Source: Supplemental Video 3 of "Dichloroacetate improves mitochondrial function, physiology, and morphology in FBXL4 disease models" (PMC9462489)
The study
The authors characterise C. elegans and zebrafish mutants, and human patient fibroblasts, lacking normal FBXL4, a protein found at least partly in mitochondria, and test candidate drugs. The worm strain, fbxl-1(ok3741), carries a homozygous 707-base-pair deletion in the worm counterpart of the gene.

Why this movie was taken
It is an example from the body-bend assay, which measures crawling on solid medium in day 1 young adults. It shows one untreated fbxl-1(ok3741) worm on an agar plate; a companion movie (Supplemental Video 2) shows a wild-type N2 worm. There is a single panel, with no fluorescent marker: the worm appears as a dark, curved outline on a plain grey-pink background. The text at top left ("VideoMach unregistered") is a software stamp. No clock or scale bar is visible in the frames checked, and the frame interval is not stated. About half of the 909 frames are repeats, so pauses of a single frame are not meaningful. The identification rests on the file's caption; no label in the frames gives the genotype.

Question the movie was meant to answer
How does an fbxl-1(ok3741) worm move on agar, and what are its body bends like?

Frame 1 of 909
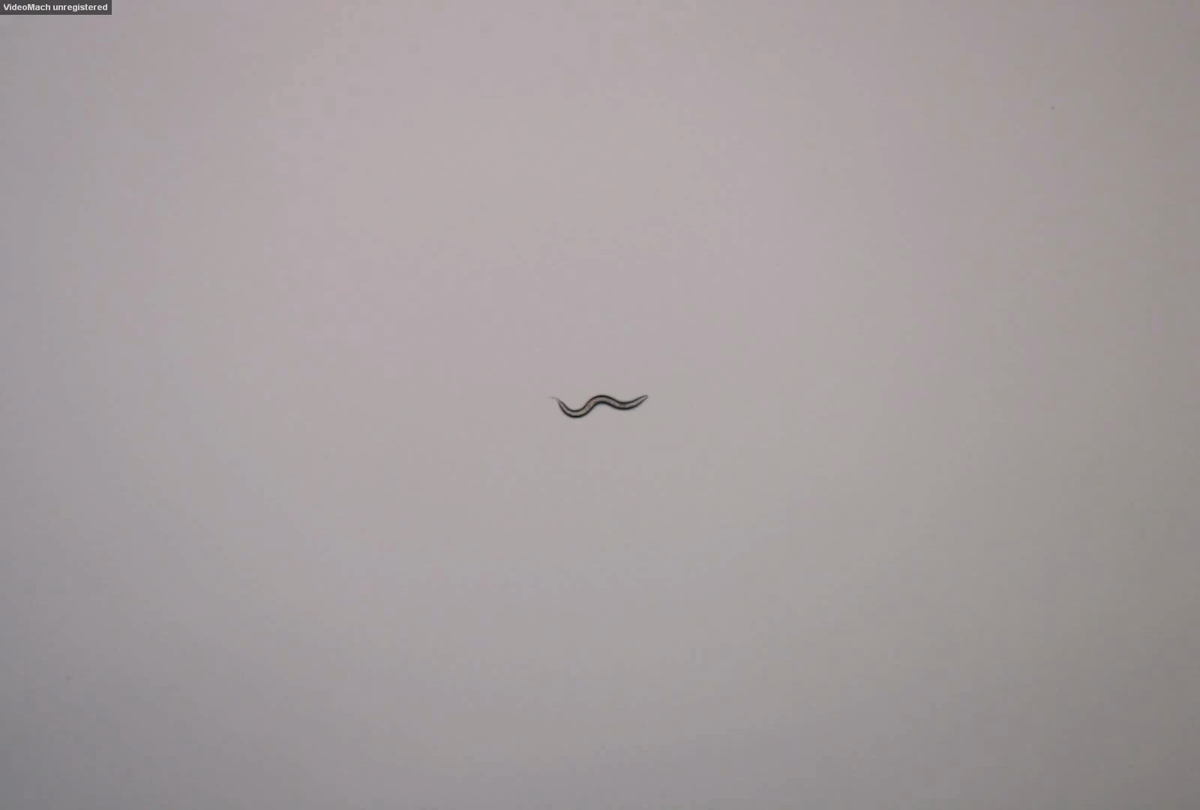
The body wall of this C. elegans adult works as a bending machine: four strips of muscle run beneath the cuticle, and the animal, lying on its side, bends in its dorsal-ventral plane. In worms generally, cholinergic motor neurons contract muscle on one side while GABAergic neurons relax the opposite side, and stretch feedback passes each bend along the body. Internal pressure and the elastic cuticle resist shortening, so the bends push against the agar and its thin water film, driving the worm forward when the wave runs head to tail. Each cycle spends ATP on myosin, calcium pumping and neural signalling, much of it supplied by mitochondria. The assay therefore asks whether losing normal FBXL-1, the counterpart of mitochondrial FBXL4, alters crawling, though bend rate cannot by itself separate muscle from neural defects.

At this moment the worm holds a normal-looking crawling posture, with three alternating bends, so opposing muscles are contracting in a coordinated pattern or holding one. The fine, whip-like end is the tail, where the bend is deepest; the blunter end is probably the head, where curvature is shallower. A single still cannot show whether the wave is travelling, how fast, or in which direction.

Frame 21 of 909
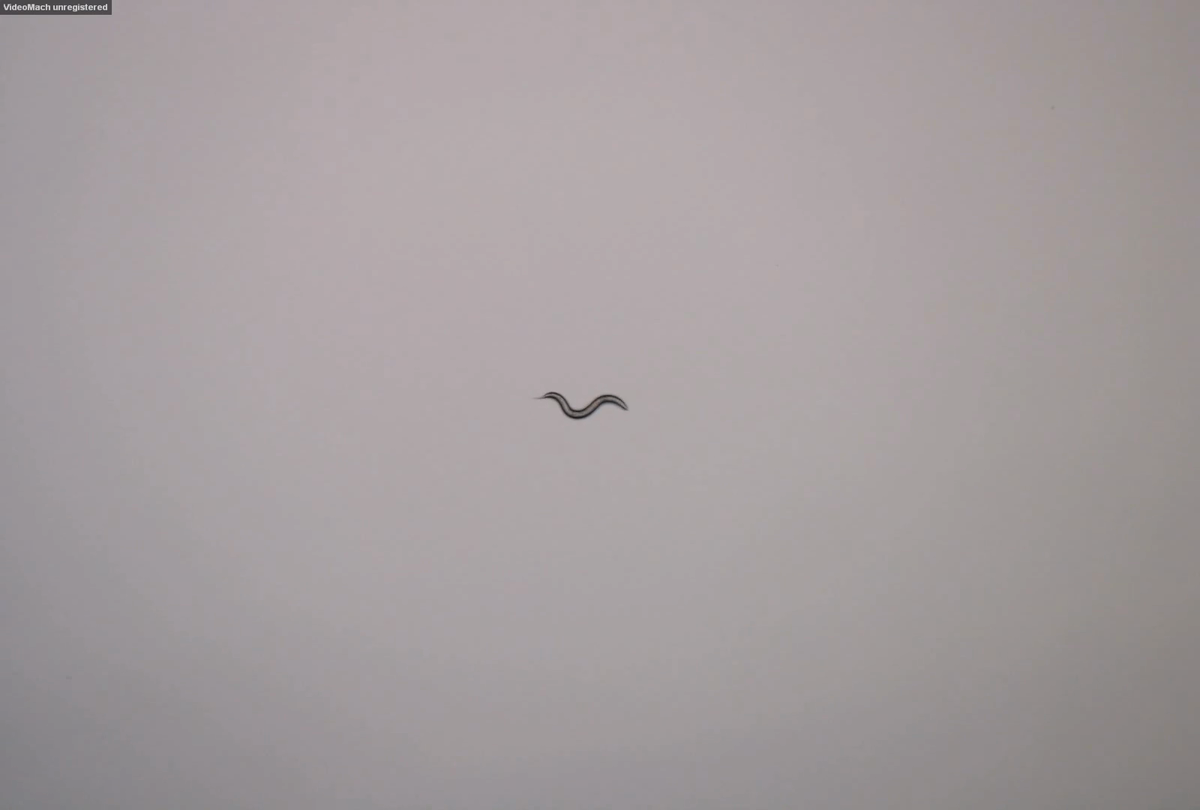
The worm is reversing: its thin tail leads and the blunter head follows, carrying the body about a fifth of its length tailward. The bends stay nearly fixed on the agar while the body slides through them, with little slip. Relative to the body, the wave therefore travels from tail to head: a new bend forms just ahead of the tail spike, the former tail bend now lies near mid-body, and the shallow bend behind the head has been replaced by the next one, of opposite sense.

In worms generally, AVA command interneurons and A-type motor neurons drive this backward program, while AVB and B-type neurons drive forward crawling. This mutant can thus generate and propagate a coordinated reversal here, so its opposing muscles still alternate effectively. The trigger is unknown; the reversal could be spontaneous or follow handling of the plate. With under one cycle seen and no clock, bend rate cannot yet be judged.

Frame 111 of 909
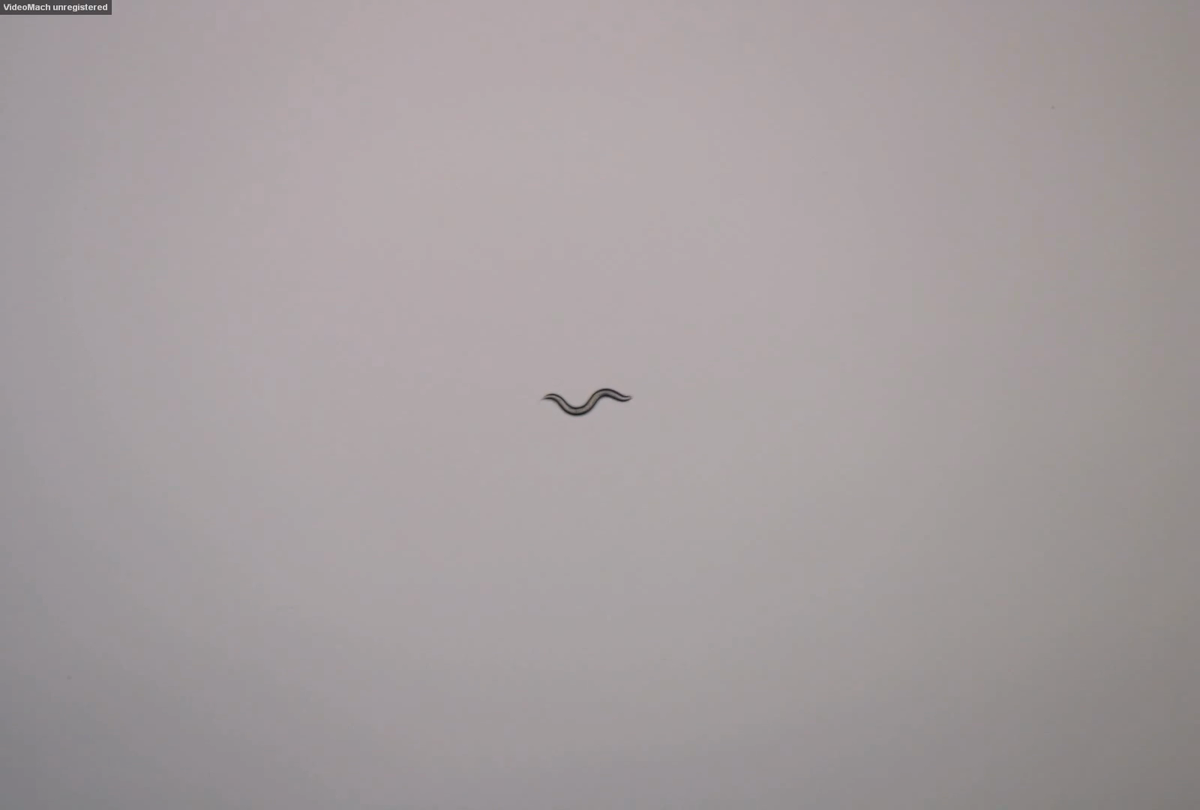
The worm ends its reversal, halts while the head makes a deep hook, and then switches to forward crawling. The tail backs up by a further tenth of a body length or less into a deeper tail bend. The blunt end meanwhile swings toward the inside of the mid-body bend through nearly half a turn, so that its tip points back over the body. For over half the interval the tail and body then hardly move while the head uncurls, straightens and bends the opposite way. Only in about the last quarter does the body slide forward, by about an eighth of a body length. The steering strengthens the earlier head assignment. The mid-body bend stays almost fixed on the agar, so the worm largely retraces its track and its heading barely changes.

In worms generally, this switch reflects falling AVA/A-type activity and rising AVB/B-type activity, while head motor neurons such as SMD steer. The hook is probably a reorienting swing that stayed open, short of an omega turn, and was undone. This mutant can bend its head very strongly and reverse wave direction, but head bending runs ahead of body drive here. Whether the halt is unusually long, or reflects fatigue, cannot be judged without a clock.

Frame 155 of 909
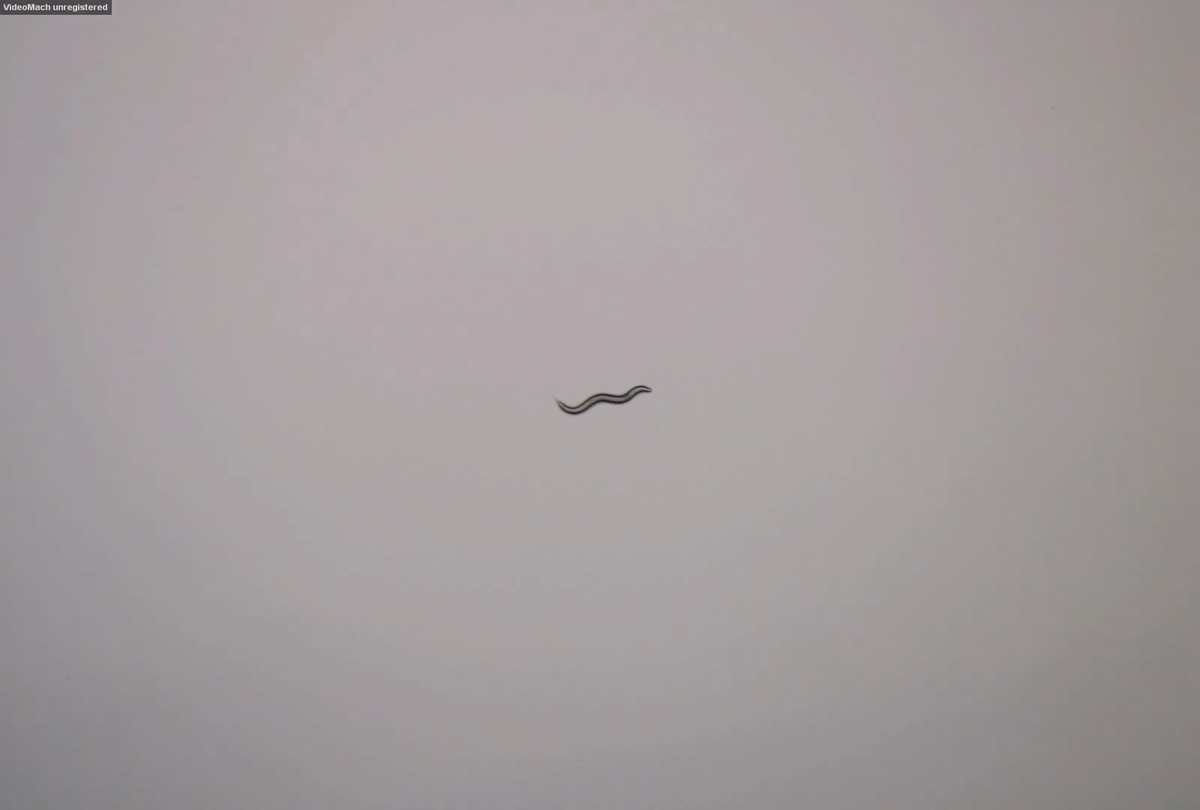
The worm is now crawling forward, head leading, and its body advances roughly a seventh of a body length. The head first swings to one side and then curls back the other way, completing about half a bending cycle. The bends laid down earlier stay almost in place on the agar while the body slides through them: the deep former mid-body bend now sits near the tail, and the old tail bend has run off the end. Relative to the body, the wave therefore runs head to tail with little slip.

In worms generally, B-type motor neurons sense the curvature just ahead of them and copy it backward, so the head largely sets each bend's shape. Consistent with this, the new front bends are shallower and more closely spaced than the deep rear one, which is probably left from the reversal and turn. This mutant thus sustains forward propagation here. The shallowness could be ordinary variation or weak head drive; one half-cycle cannot tell.

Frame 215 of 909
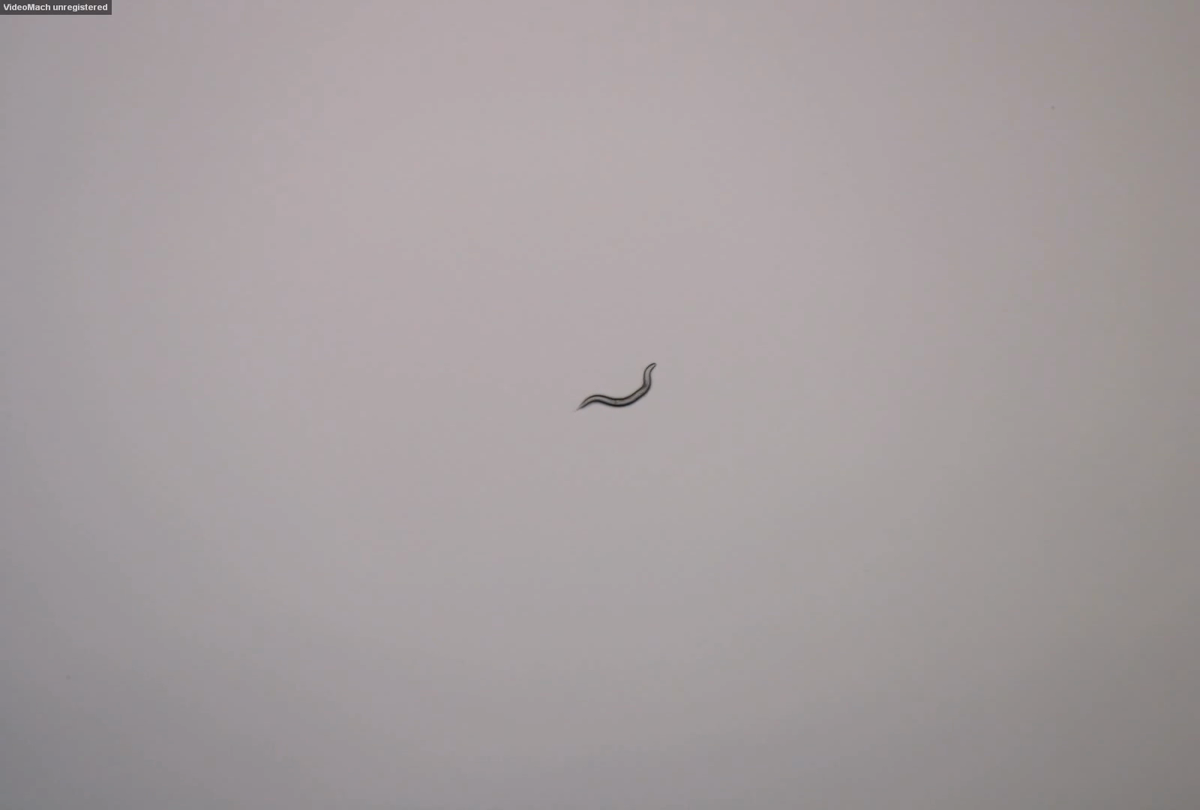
The worm keeps crawling forward and begins to turn, using a strong head swing. The shallow bend behind the head flattens instead of travelling back. The head then bends nearly a right angle toward the opposite side and finally curls back at the tip. The new head bend merges with the same-sense bend behind it into one long curve, leaving fewer alternating bends. Farther back, the bends stay nearly in place on the agar while the deep rear one runs off the tail, so propagation continues with little slip. The tail advances about a quarter of a body length, in two bouts: a shorter one early and a longer one late. Between them, around frames 171–187, the body almost stops while the head starts its swing.

In worms generally, steering comes from biasing head bends to one side through motor neurons such as SMD and SMB, and the body then follows the head's path. That probably explains this turn, though its cue is unknown. The deep bend weakens the idea that weak head drive made the earlier bends shallow: this mutant can still bend its anterior strongly. The brief near-stop could be steering or a short lapse in forward drive; the quick recovery argues against lasting fatigue.

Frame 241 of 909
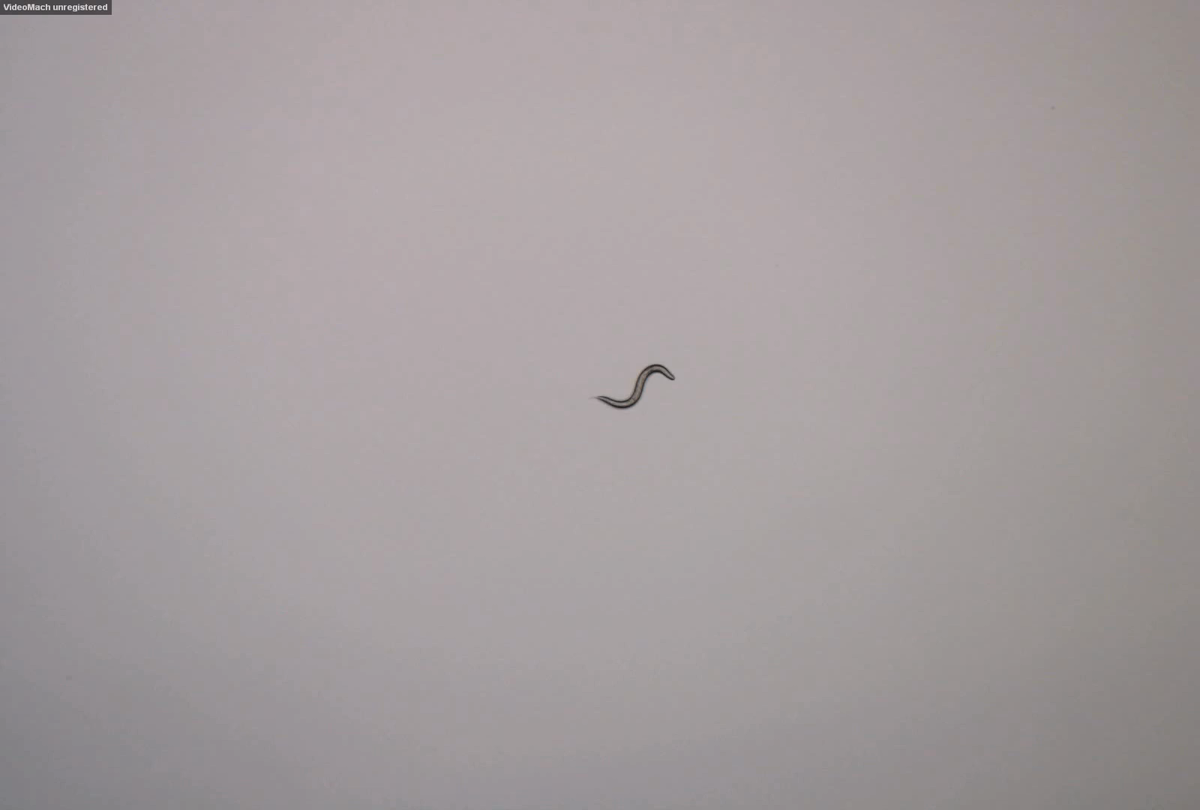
The worm keeps crawling forward and swings its head back the other way, so the previous turn is partly offset. The slight curl at the head tip grows into a deep bend, turning the tip through roughly a right angle toward the opposite side. The long merged curve straightens at its front and tightens at its rear, leaving two deep opposing bends in a simple S. The rear bend stays nearly fixed on the agar while the body slides through it, and the old tail bend runs off the end.

Dorsal and ventral head muscles have probably exchanged dominance, with B-type motor neurons passing the bend backward. The tail advances nearly a fifth of a body length, in fewer than half as many frames as before and fairly steadily. If the repeated frames are evenly spread, the worm has sped up, so the earlier slowness was probably steering rather than lasting fatigue. Comparing this bend rate with wild type still needs a clock.

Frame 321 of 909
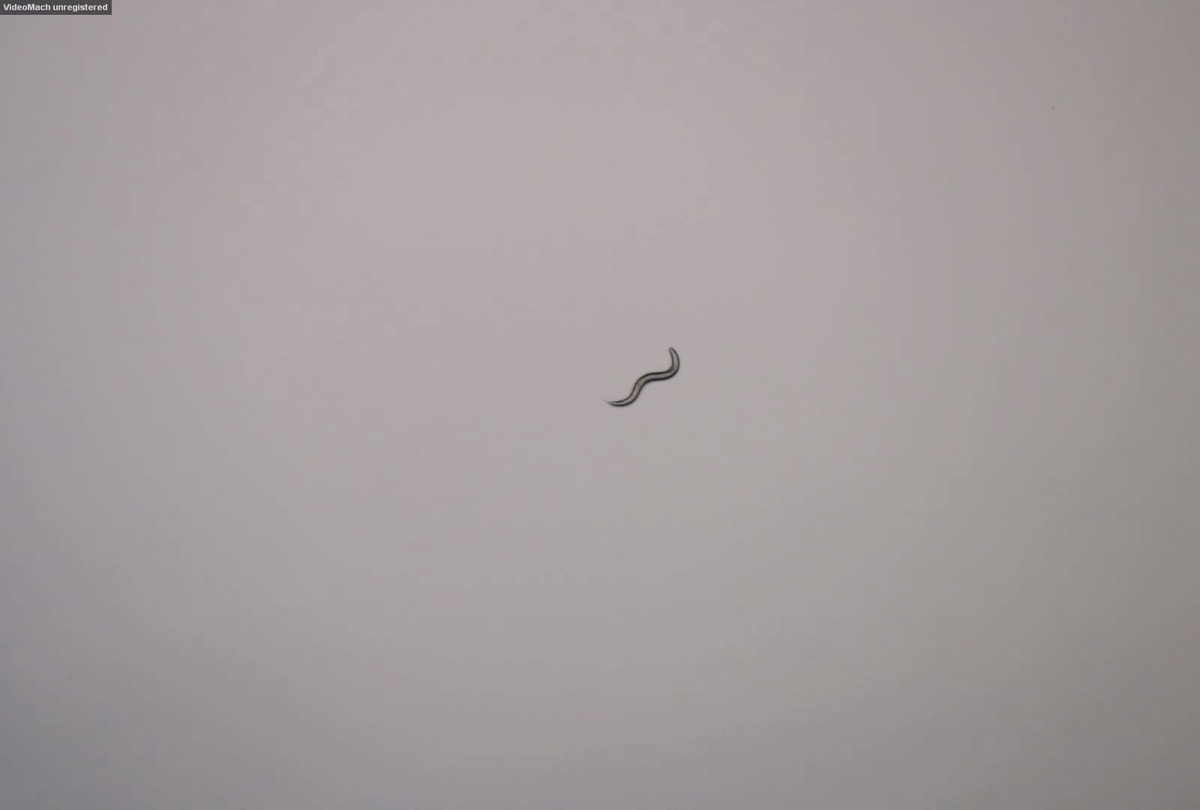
The worm interrupts forward crawling with a brief reversal, then resumes on a new path. It first moves quickly forward by about an eighth of a body length while the head bend deepens until the tip points sharply aside. The head then partly uncurls, and after a momentary halt the tail backs up by roughly an eighth of a body length while the head is drawn back. The bends stay nearly in place, so the body retraces its track. Forward motion then returns: the head curls to the opposite side, building a nearly right-angled bend. Behind it the former anterior bend becomes shallower but still passes back to mid-body. Three alternating bends replace the S.

In worms generally, short reversals reflect transient dominance of AVA/A-type over AVB/B-type neurons. Both switches occur here with almost no delay, so this mutant's muscles can shift programs promptly. The cue is unknown. The weakened bend suggests posterior segments did not copy its full depth; the reversal and new head swing probably reshaped it without erasing it.

The tail gains only about a sixth of a body length overall. Much of this low progress comes from the back-and-forth, so it is not by itself evidence of muscle fatigue.

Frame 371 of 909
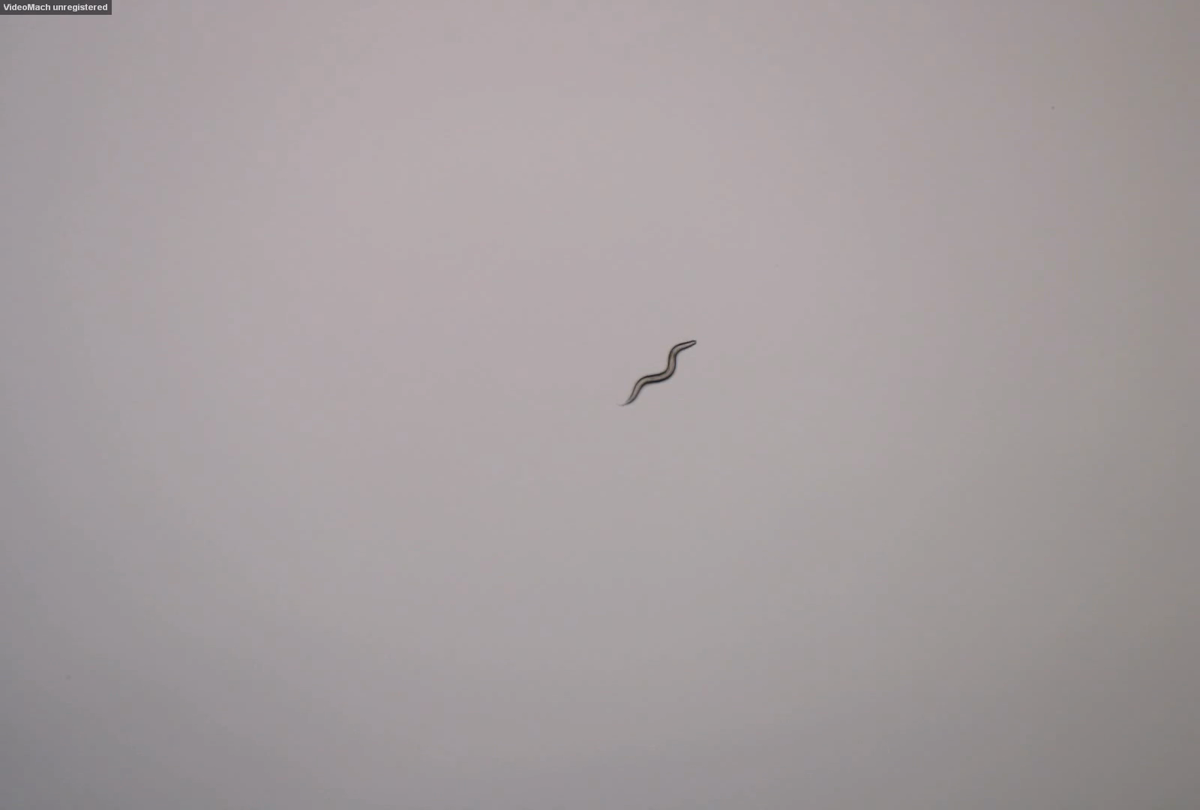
The worm now crawls forward without visible reversal, passing one new bend into its anterior. The head, first curled toward one side, straightens and then bends to the other, so its dorsal and ventral muscles have probably exchanged dominance. The former head bend now lies near mid-body, the bend behind it moves closer to the tail, and the rearmost bend largely runs off the end. Both travelling bends are kept as they pass backward, the front one losing only a little depth. This is consistent with intact curvature copying by B-type motor neurons.

The tail advances only about an eighth of a body length, and not evenly: the body nearly stops around frames 341–361, while the head straightens, and then picks up again. The mid-body bend also drifts slightly backward on the agar, which suggests a little slip or reshaping. This half-cycle takes about twice as many frames as the earlier fast head swing, now with no reversal to explain it. Bending rate therefore probably varies within forward crawling; lower motor drive or limited energy supply could contribute, but one slow half-cycle cannot show fatigue.

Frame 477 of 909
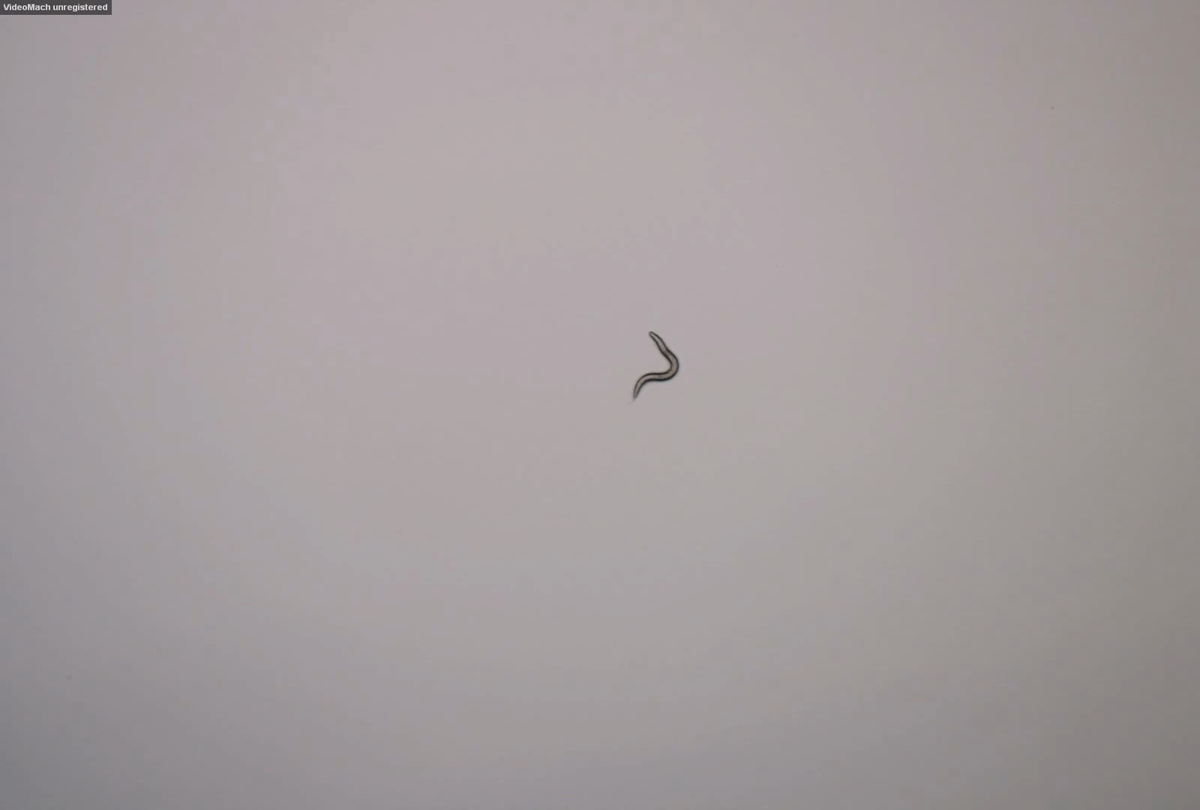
The worm breaks off forward crawling again for a short reversal, then turns sharply onto a new heading. It first advances about an eighth of a body length while the head bends to one side. The tail then backs up by slightly more than that, cancelling the gain, and the head swings to the opposite side. As forward motion returns, the head curls into a hook, so the tip points almost backward. The tip then uncurls and leads off at about a right angle to the former heading. The hook's bend stays nearly fixed on the agar as the anterior extends past it, so forward propagation has resumed.

In worms generally, reversals coupled to deep turns reorient the animal, with SMD and RIV neurons helping drive the deep head bend. Here the hook never closes onto the body, so it is a partial turn rather than a full omega. This strong bend argues against grossly weak anterior muscle. The tail again gains only a little over a tenth of a body length, mostly because reversing and steering consume the interval, though it also barely moves at the end.

